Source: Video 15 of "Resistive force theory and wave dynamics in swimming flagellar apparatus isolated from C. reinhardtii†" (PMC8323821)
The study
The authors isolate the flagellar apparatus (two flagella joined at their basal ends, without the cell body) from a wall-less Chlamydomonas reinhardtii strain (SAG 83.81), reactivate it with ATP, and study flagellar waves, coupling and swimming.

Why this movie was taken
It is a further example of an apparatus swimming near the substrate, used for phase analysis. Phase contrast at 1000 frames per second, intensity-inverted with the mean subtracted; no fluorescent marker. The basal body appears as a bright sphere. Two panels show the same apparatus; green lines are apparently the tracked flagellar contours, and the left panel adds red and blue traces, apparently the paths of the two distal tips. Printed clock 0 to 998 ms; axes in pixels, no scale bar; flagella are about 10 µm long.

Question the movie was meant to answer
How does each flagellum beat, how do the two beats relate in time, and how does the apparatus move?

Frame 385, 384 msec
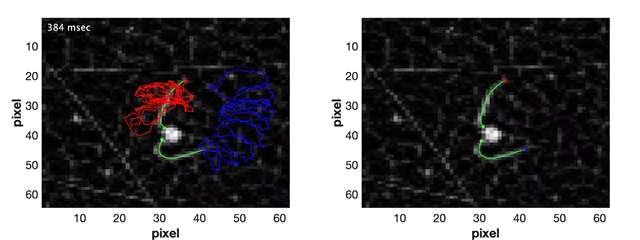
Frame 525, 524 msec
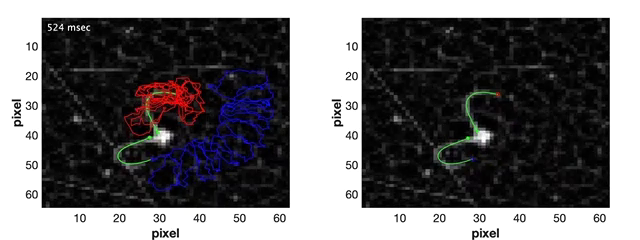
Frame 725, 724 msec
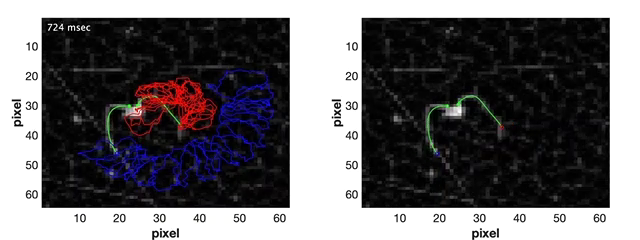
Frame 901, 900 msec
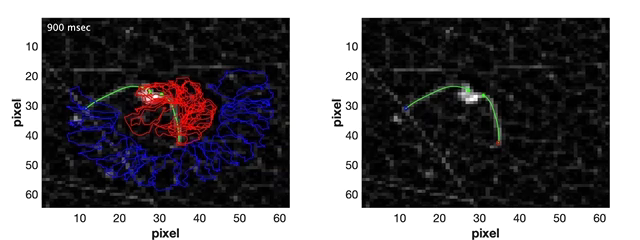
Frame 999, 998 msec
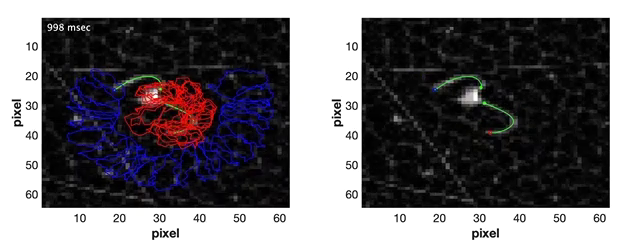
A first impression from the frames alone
Possible phase-dependent beat period: slower in step, faster half a beat apart. In the kymograph, successive crossings of the first flagellum's contour look about 36-41 ms apart near the in-step times (about 515 and 738 ms) but only about 31-34 ms apart near the half-beat offset (about 570-630 ms). These are rough readings. The shape-recurrence estimates in the notes lean the same way: about 38 ms in the in-step beats at 0-38 and 484-524 ms, against a 36.6 ms mean. The partner's slow 46-48 ms beats also surround the in-step time near 955 ms. If real, each axoneme's rate depends on the other's phase even though they never lock. Both slowing together would leave the slip rate nearly steady, so the coupling would be hidden from a test of phase difference alone. From other work, the antiphase gait of ptx1 mutants is faster than the in-phase gait. Basal recoil changes where a fixed line cuts the flagellum, so the effect could be geometric.

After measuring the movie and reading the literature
Unsynchronised flagella: beat period varies with partner's phase
In both of two isolated pairs of algal flagella that never synchronise, the faster flagellum's beat period rose and fell by about 4-5% with its partner's position in its beat, slowest somewhat before the two came into step, while the slower flagellum did so clearly in only one of the two pairs.

Two limits come first. No apparatus with a single active flagellum was examined, so absence where it is expected is untested, and the null made by pairing flagella across movies was not clean. Contours are the authors' drawn lines, retraced.

Two flagella joined only at their bases beat at 27.3 and 23.0 Hz and slip past each other about 4.2 times a second. The first reader suspected that each slows when the two are in step and quickens half a beat apart.

With phase taken from curvature, which recoil of the base does not change, the fast flagellum's period varies at the slip frequency in 2 of 2 apparatuses: by 1.4 ms around 36.8 ms in this movie and by 1.9 ms around 37.8 ms in Video 1 (autocorrelated surrogates p=0.003 and 0.023). Its slowest beats come 0.16-0.26 of a slip cycle before in-step. The literal in-step against half-beat contrast fails for it in both (p=0.18 and 0.87), although distal curvature in the main movie puts the slowest beats close to in-step (D=0.94). The slow flagellum slows near in-step clearly in Video 1 (p=0.005), but only weakly here (p=0.11; direct contrast p=0.04).

Leakage of the partner's motion would make a one-sided sideband; the fast flagella's are symmetric, and tip-to-sphere distance agrees. Against this, a tip-anchored trace weakens the main-movie effect (fast p=0.05, slow p=0.35), the slow flagellum's effect here sits near the base, and a two-phase fit finds almost none in it.

The reader's idea that both slow together and leave the slip steady is only partly right. In the main movie the in-step terms nearly cancel, but a sine term remains, and slip varies by about a quarter, or by 8% in the tip-anchored trace. In Video 1 it varies by about 40%.

The source paper says that the flagella perturb one another's phases but treats the fluctuations as minor and the coupling as not estimable. The phase figures opened, Fig. 4 and S5, do not bin by phase difference. In live cells antiphase beating is faster through a discrete gait change. What is new is a smaller, continuous version in two isolated apparatuses. That one flagellum causes the other's change is inferred; which force carries it is untested.

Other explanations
1) Independent rate drift that happens to fall at the slip frequency, about 12%. Against: AR(1) p=0.003 and 0.023 (fast), 0.005 (slow, Video 1), with similar preferred phases in two apparatuses. For: slow, main, p=0.11. Pairing flagella from different movies still gave median amplitudes of 0.86-1.41 ms, median p 0.08-0.27; those slip rates (3.54 and 5.00 Hz) lie within about 1 Hz of the true ones, so the null is not clean. 2) Tracking leak near the bright basal sphere, about 9%. Against: symmetric fast sidebands and the tip-to-sphere marker. For: weaker in the main tip-anchored trace, stronger near the base, and unequal sidebands in the slow flagellum of the main movie. 3) Out-of-plane roll at the slip frequency, about 4%. For: projected length varies 2-5% at that frequency. Against: in the fast flagella amplitude modulation (0.05 and 0.14) is below phase modulation (0.33 and 0.35 rad). 4) Kymograph geometry, the reader's own worry: it probably widened the reader's range, but the modulation survives in frame-free curvature.

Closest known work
Nearest, opened at passages: PMC7616080, ptx1 antiphase beats at 82 Hz against 58 Hz in phase, like the faster flagellum in wild-type slips. Same: rate depends on relative phase. Differs: whole live cells and a discrete gait switch of about 40%. Also opened at passages: PMC3973360, wild-type slips with a faster, smaller trans beat, described with a coupling function and a washboard potential; locked cells, not continuous drift. Source PMC8323821 (opened): same movies; mutual perturbation stated, not measured against phase difference. Left as new: the size and preferred phase of a small, continuous modulation in 2 drifting isolated apparatuses. Abstract openings only: PMC4113993 (flow coupling between separate Volvox cells), PMC11098555 (coordination in whole cells). Cell-body rocking and load-dependent phase speed are background knowledge; a check searched for them and no such paper was opened.

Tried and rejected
Instantaneous-frequency plots were too noisy within the beat to judge. The two-phase coupling fit explained only about 20% of variance, was dominated by fast terms, and gave the slow flagellum almost no slip-frequency term (0.09 Hz, against 0.97 Hz for the fast one); this counts against a slow-flagellum effect in the main movie. Cross-pairing was not a clean null. 'Slow exactly in step' failed for the fast flagellum in 2 of 2 apparatuses on whole-length phase: +0.5 ms, p=0.18, and -0.56 ms, p=0.87. Two opened movies were simulations. Not run: retracing from raw pixels, and a one-flagellum negative control.

